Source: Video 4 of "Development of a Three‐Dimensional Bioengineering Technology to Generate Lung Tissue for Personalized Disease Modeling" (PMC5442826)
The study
The authors mix human lung cells with alginate hydrogel beads (about 161 ± 80 µm, coated with collagen I and polydopamine) in rotating bioreactors, aiming to build lung-like organoids for disease modelling.

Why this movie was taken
It is a test of myosin II in organoid formation, using the inhibitor blebbistatin in the culture medium. The opening card reads: myosin II inhibition, 1 mL Col1/PD Ba-alginate beads, 4 mL vessel, 4 million fetal lung fibroblasts, 0 hr, 16.5 rpm. A GoPro camera with a macro lens and two white LEDs, on a custom mount fixed to the vessel, films in white light; there is no fluorescent marker. Single view, with text cards or printed times in hours; the last frame is labelled 240hr. The paper's time-lapse setting is 2 images per second. The blebbistatin dose in this vessel, whether rotation speed changes later, and the scale are not stated.

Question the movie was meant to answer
How do the beads and cells behave over time in the rotating vessel when myosin II is inhibited?

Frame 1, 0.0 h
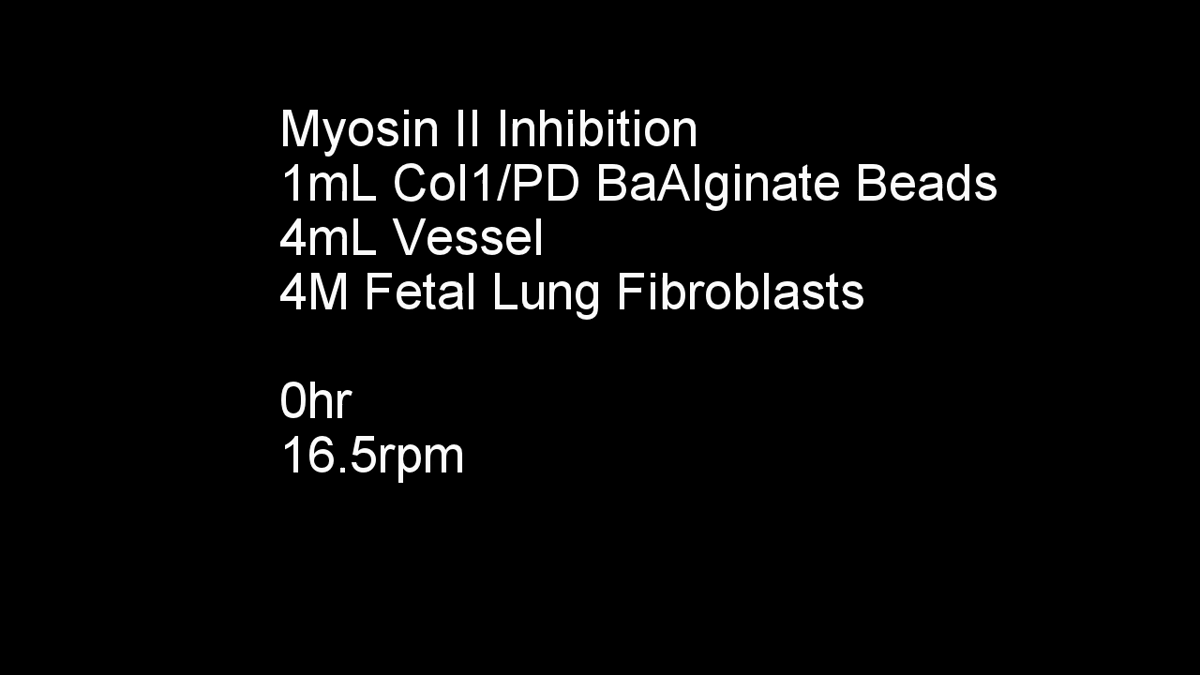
Fetal lung fibroblasts are about to meet collagen-coated alginate beads in a slowly turning vessel, where they could bind the beads into a tissue. The beads act as space-holders, roughly standing in for air spaces, while the fibroblasts supply the living, contractile part. Fibroblasts are known to grip collagen I through integrins such as α2β1, spread by polymerising actin, and anchor themselves at focal adhesions. A cell attached to two beads can bridge them. Non-muscle myosin II then slides actin filaments, so the bridge pulls, and many such cells together would draw loose beads into a compact mass. Rotation keeps beads and cells suspended and colliding, so they stick to each other rather than to the vessel floor.

Blebbistatin holds myosin II in a state that binds actin only weakly, removing most of this pull. Actin still polymerises and integrins can still bind, but adhesion is not untouched: in other fibroblasts a high dose dissolved focal adhesions, removed small new focal complexes and left lamellipodia as unattached ruffles (PMC3396643). The experiment therefore asks how far adhesion alone can gather the beads. Probably some sticking survives while compaction is weak or late.

The system is at its starting point: the card gives 0 hr, 16.5 rpm, and 4 million fibroblasts with 1 mL of beads in 4 mL. No cells or beads are visible yet, so attachment and aggregation cannot be judged.

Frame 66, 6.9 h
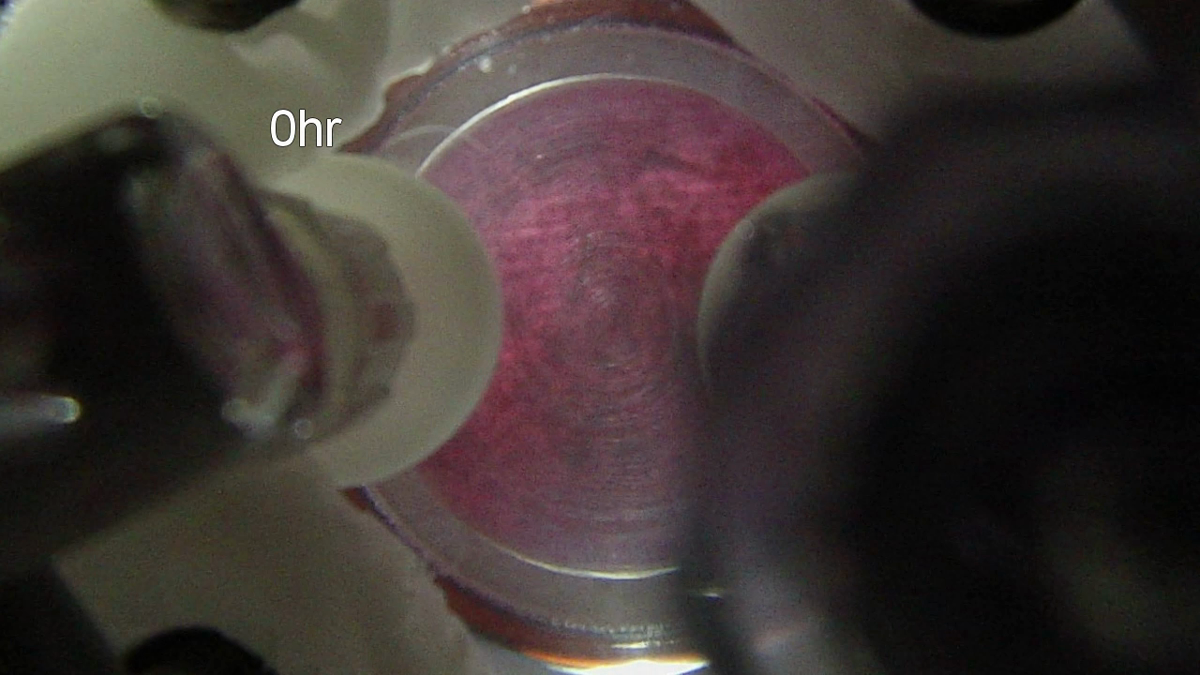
The beads and fibroblasts are still a loose suspension, with no tissue built yet. The printed clock reads 0 hr, so I take this as the start of culture rather than nearly 7 h in. A fine, streaky haze extends across the medium with no discrete clump, as expected if beads of about 160 µm are dispersed and carried round separately. The fine concentric arcs are probably marks on the vessel face rather than circling beads. Individual fibroblasts are too small to resolve here, so attachment cannot be seen.

Rotation probably balances settling, keeping beads in repeated, gentle contact with cells. In other cultures, fibroblasts take minutes to hours to bind collagen through integrins and spread, so few lasting bridges would be expected yet. The absence of clumping therefore says nothing about blebbistatin: beads would also be loose at this stage with myosin II active. This is the dispersed baseline for judging later gathering.

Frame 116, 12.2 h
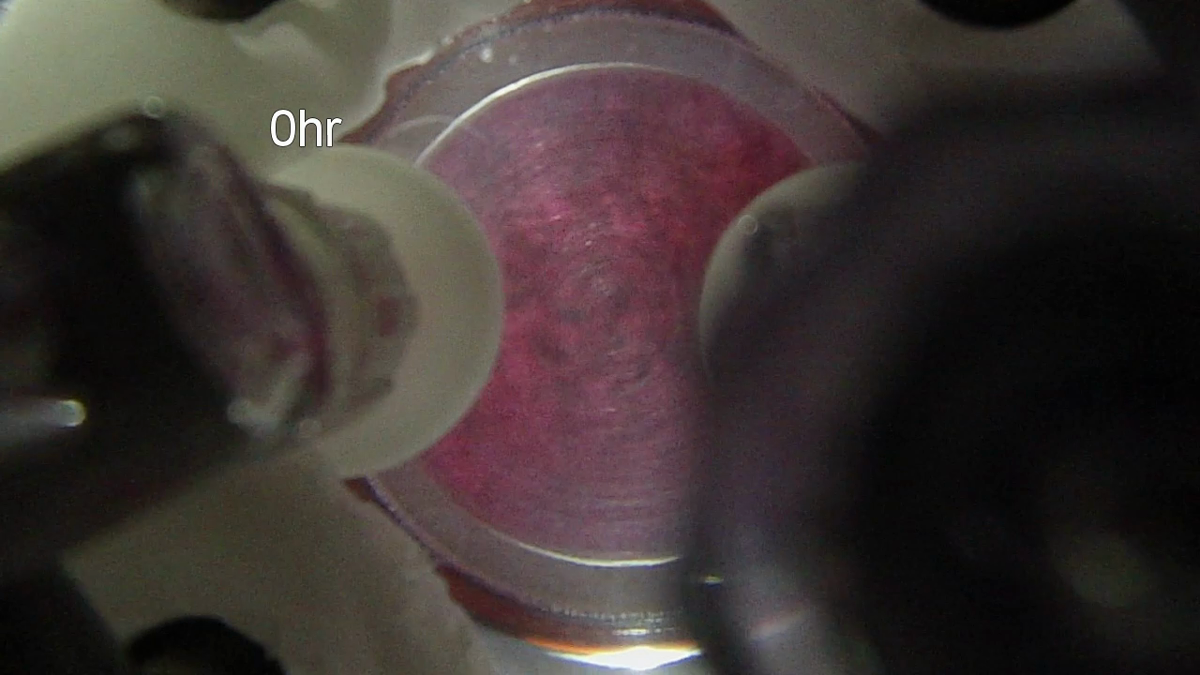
The beads and fibroblasts remain a dispersed suspension. The printed clock still reads 0 hr, so this interval is probably minutes of culture at most, not five hours. The haze is patchier now, but its lighter and darker patches rearrange from one moment to the next and none persists or grows, while the arcs on the vessel face stay put. That fits beads being carried past one another by the fluid, with local crowding that forms and disperses, rather than cells holding beads together.

Fibroblasts may be making their first integrin contacts with the collagen coat, but single cells are not resolved. Because bridging must come before pulling, this stage does not yet test myosin II. A lasting clump that keeps its shape as it turns would be the first sign of bridging.

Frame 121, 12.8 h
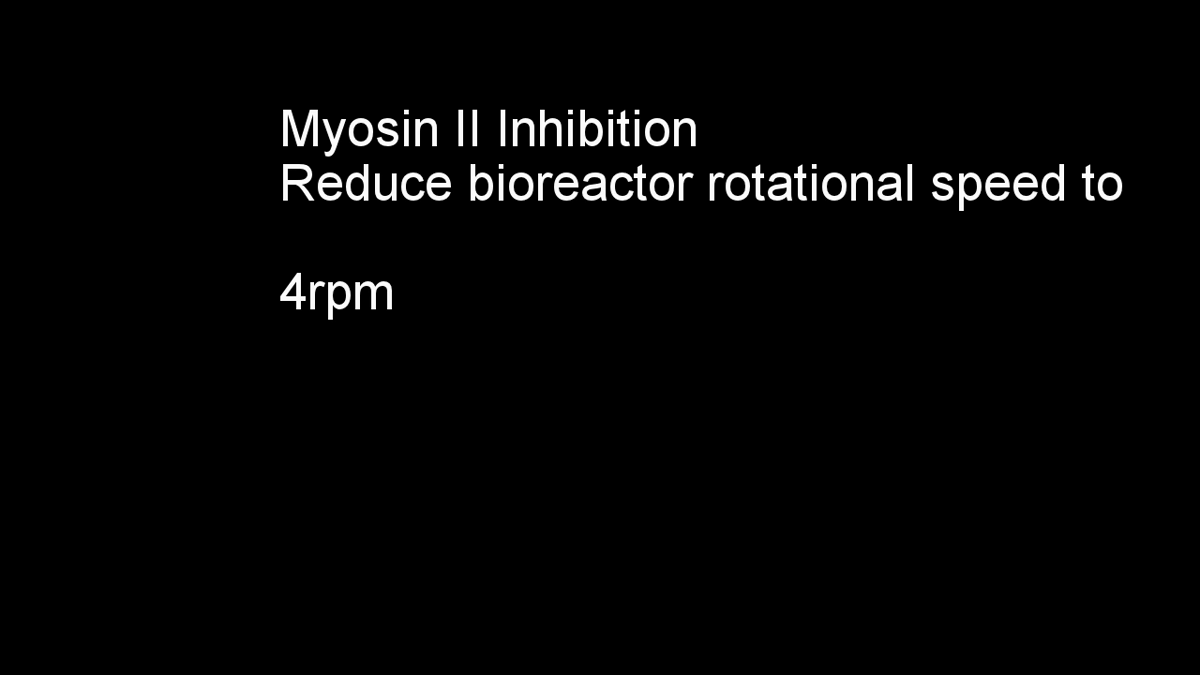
The culture's mechanical setting is changed here: the card says rotation is reduced from 16.5 to 4 rpm. It shows no cells or beads and gives no culture time, so neither aggregation nor the delay since 0 hr can be read from it.

At about a quarter of the speed, each bead has roughly four times longer to fall before the vessel carries it round again, and outward centrifugal drift drops about 17-fold. Beads will probably travel wider paths, crowd together more and meet more gently. Longer contacts and lower shear should favour fibroblasts forming integrin attachments and spreading from one collagen coat to the next, steps that depend on myosin II less than pulling does, although blebbistatin can weaken them too.

This complicates the myosin test. Gathering at 4 rpm could come from settling alone, so only a cluster that stays together as it tumbles would indicate cell bridging, and only one that progressively tightens would suggest residual contraction.

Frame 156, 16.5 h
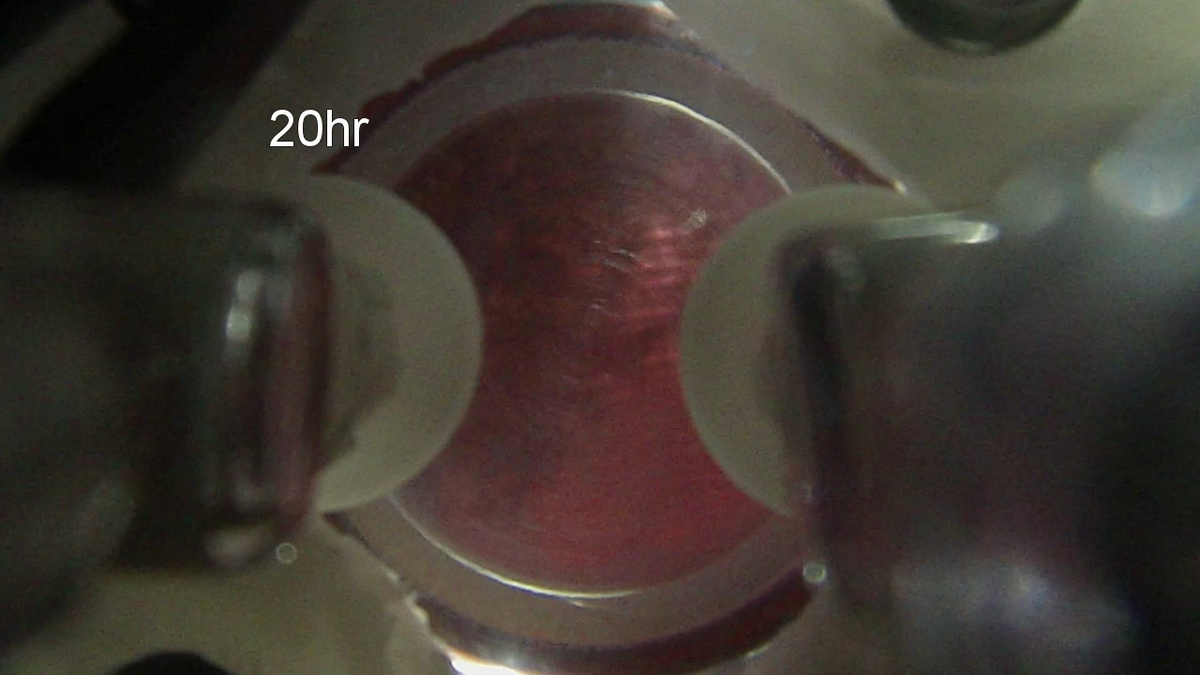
By 20 h on the printed clock, the beads have settled to one side of the vessel as a broad, mottled bed, and the fibroblasts have not gathered them into a compact tissue. The bed ends at an uneven but clear border against a zone of nearly clear medium, which was absent from the haze at 0 hr. It does not move in this brief opening. Beads dropping out of suspension at the slower 4 rpm would give this without any cell pull, so the border alone is not a sign of tissue.

In other cultures, fibroblasts attach to and spread on collagen well within 20 h, and begin to contract loose collagen gels within a day. Many cells here may therefore already coat beads and form small bridges, below what this view resolves. Without myosin II pull, such bridges would probably stay slack and break easily under shear. This first informative time point fits weak or delayed compaction, but low bead contact before the speed change, or poor attachment, would look the same, and this movie has no uninhibited vessel for comparison.

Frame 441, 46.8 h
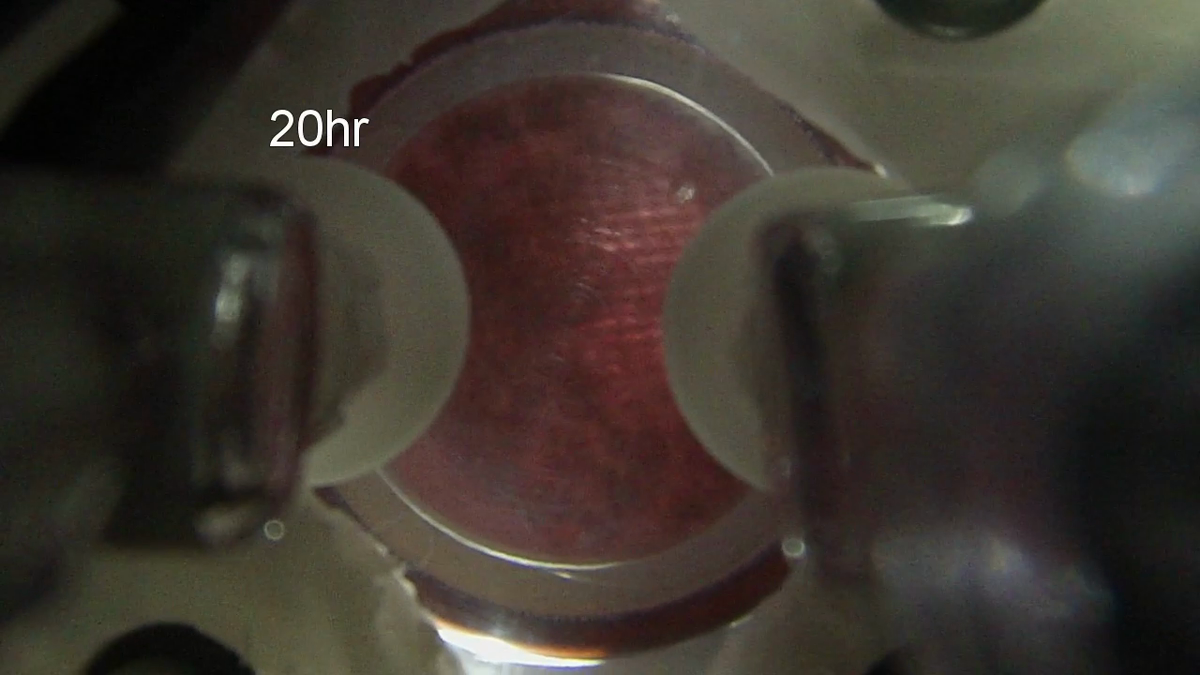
Once rotation carries them, the beads and fibroblasts travel round the vessel as a coarse, loosely clustered suspension, not as one tissue. The settled bed lies still at first, then swings loose, and dark mottles sweep through the lower vessel, leave it clear and return about once per turn. The printed clock stays at 20 hr, and several turns pass, so this is a minute or two of culture, not 30 h. Because the camera turns with the vessel, gravity's direction sweeps round in the view and the beads keep falling toward a new side. This redistribution needs no cell movement.

The coarse grain could mean that fibroblasts hold a few beads together through integrin–collagen contacts, which need little myosin II pull. Crowding at 4 rpm could look the same, because no single patch can be followed tumbling intact. The patches neither merge into a dominant mass nor visibly tighten. That fits adhesion without strong contraction, but over so short an interval it cannot show that blebbistatin is the cause.

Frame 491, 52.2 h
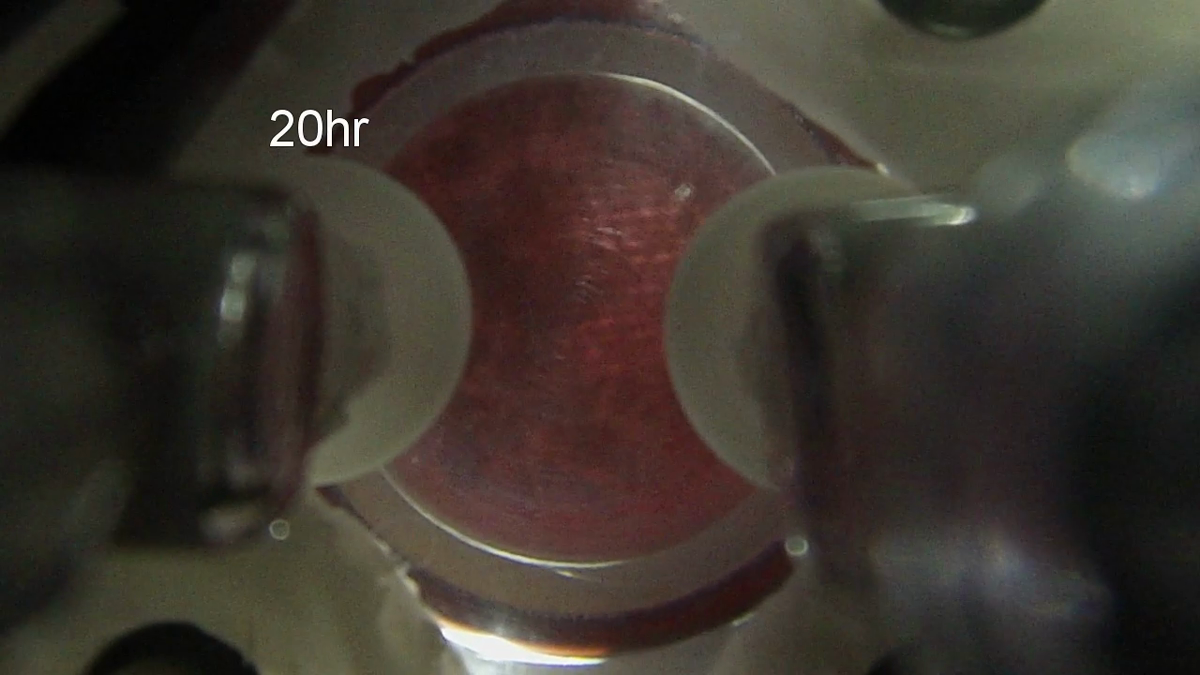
The beads are still being carried round as loose material or small groups, and the fibroblasts have not locked them into one tissue. The clock stays at 20 hr. Near the lower rim, the dark mottling gives way to a smoother, lighter zone that shifts toward one side, fills with mottles again, then reappears, completing about one more turn of the same cycle.

The settling beads leave and refill each side as gravity's direction sweeps round the view. This needs no cell movement and is too fast for fibroblast spreading or contraction.

Integrin contacts may hold some beads together, since the grain remains coarse, but no edged clump can be followed through the cycle. Strong myosin II-driven compaction is not evident, though neither blebbistatin's effect nor weak bridging can be isolated here.

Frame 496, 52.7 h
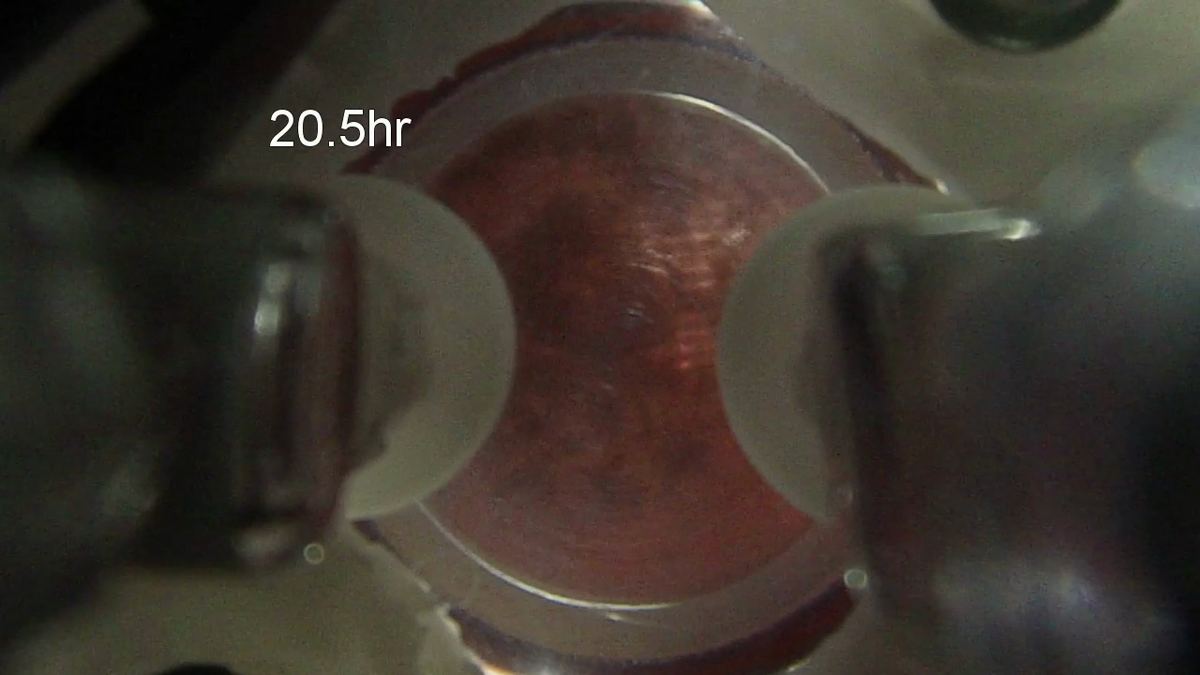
The fibroblasts and beads remain in loose, mobile groups half an hour later on the printed clock, now 20.5 hr. Several soft-edged dark patches stand out a little more in the lower half of the vessel, above a smoother zone near the rim. They may be small clusters of beads linked by fibroblasts, but settling could crowd beads in the same way. None merges with another or tightens, so adhesion without strong myosin II pull remains plausible but unproven.

The medium's tint shifts at the clock change, in the direction phenol red takes as pH falls, if this medium contains it. The neutral fittings around the vessel keep their hue, so a camera colour adjustment is an unlikely cause. Fibroblasts release lactate and CO2, so some acidification is expected from a million cells per millilitre, and CO2 re-equilibration after handling could add to it. The shift therefore hints that the cells are alive and metabolising in the drug.

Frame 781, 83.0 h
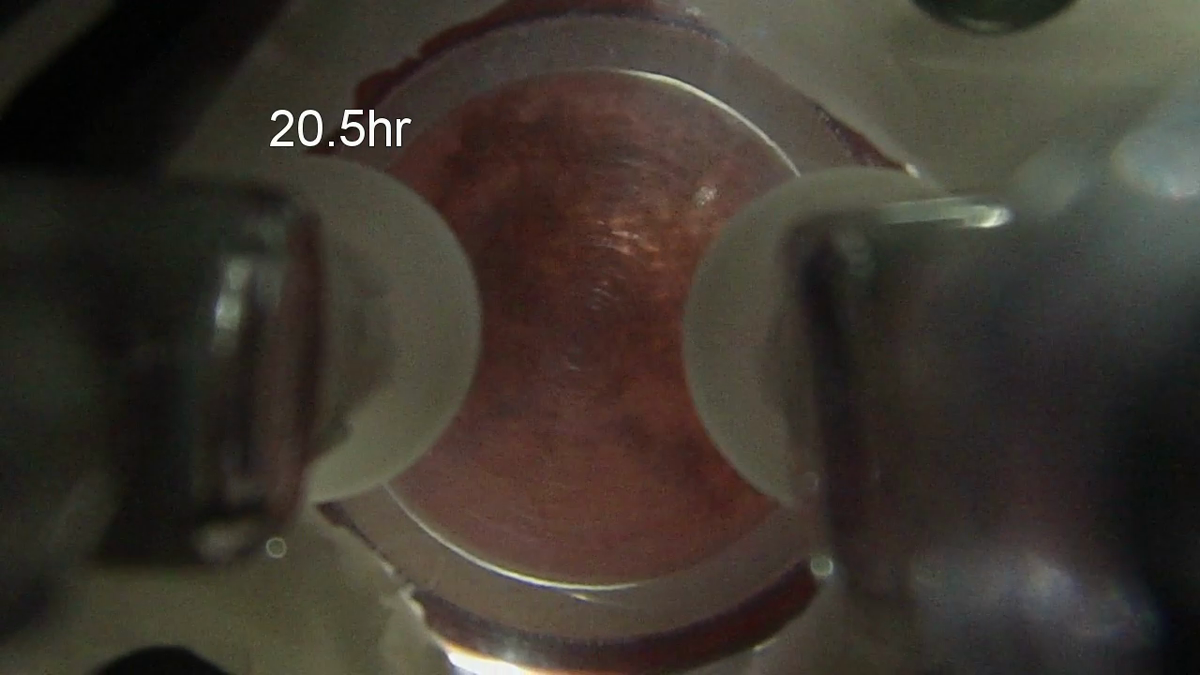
The fibroblasts and beads are sorting into two populations: clusters that now hold their place in the upper and middle vessel, and looser clusters that still circulate. The clock holds at 20.5 hr, and about seven turns of the vessel pass. Once per turn, dark clumps fall along the lower rim, gather toward one side, climb out of the lower half and leave it clear, while the mottled upper body hardly changes place. The lower vessel also varies somewhat less by the end than at the start, so fewer clusters may be joining the circuit.

Holding station while gravity sweeps round needs restraint. Fibroblasts on collagen, or the sticky polydopamine coat, may be fastening beads to one another or to the vessel face. The mobile clumps have larger, clearer gaps between them than at 20 hr, which makes some bead-to-bead cohesion more plausible, although their soft outlines change from turn to turn. The circuit itself is flow and gravity, not contraction, so it neither reveals residual myosin II pull nor proves that blebbistatin has removed it.

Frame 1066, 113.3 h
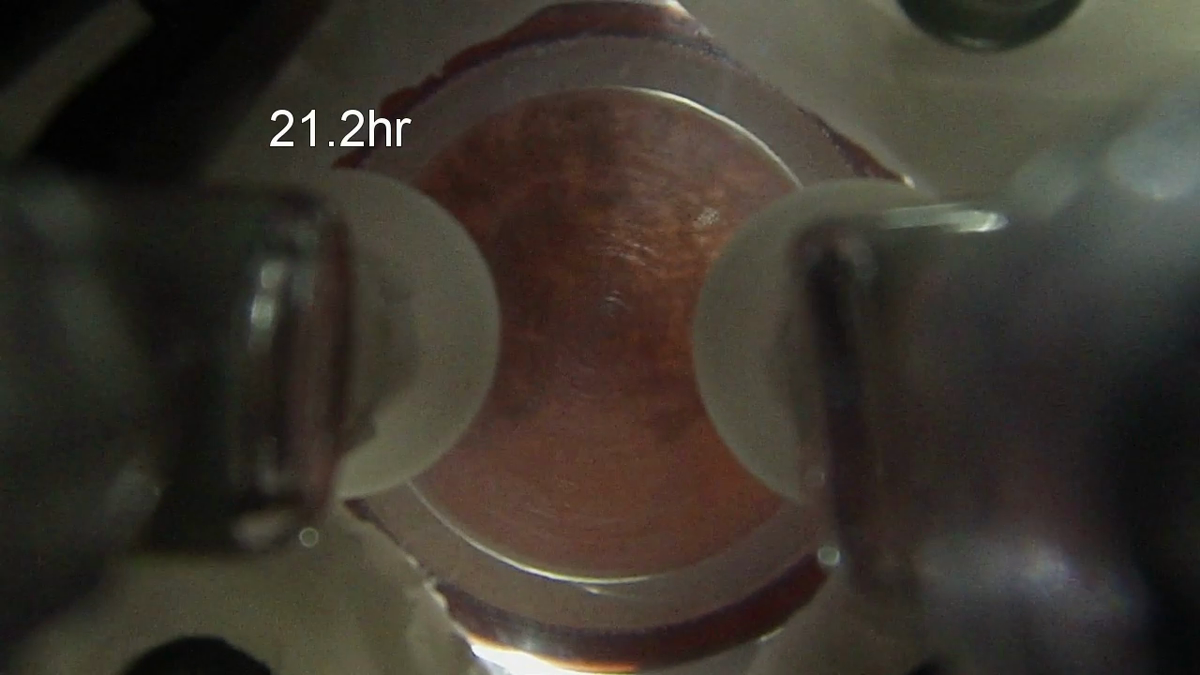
The fibroblasts and beads stop circulating between 20.5 and 21.2 hr on the printed clock. At the end of the 20.5 hr recording, dark clumps still sweep along the lower rim once per turn. At 21.2 hr the lower vessel stays clear, and a mottled body of packed clusters in the upper and middle vessel keeps the same pattern through about four turns. Light at the rim keeps cycling, so the vessel is still rotating and the material is held in place.

Forty minutes is long enough for fibroblasts to extend actin-rich protrusions onto neighbouring surfaces and add integrin contacts. The loose clusters have probably been captured by those already holding, with the body anchored to the vessel face or wedged across the vessel; polydopamine could help. Capture and anchorage need adhesion more than myosin II pull, so they can occur with contraction blocked. The body remains soft-edged and mottled, so contractile compaction is not evident.

The medium shifts further in the acid direction while the fittings keep their hue, supporting live, metabolising cells over a camera change.

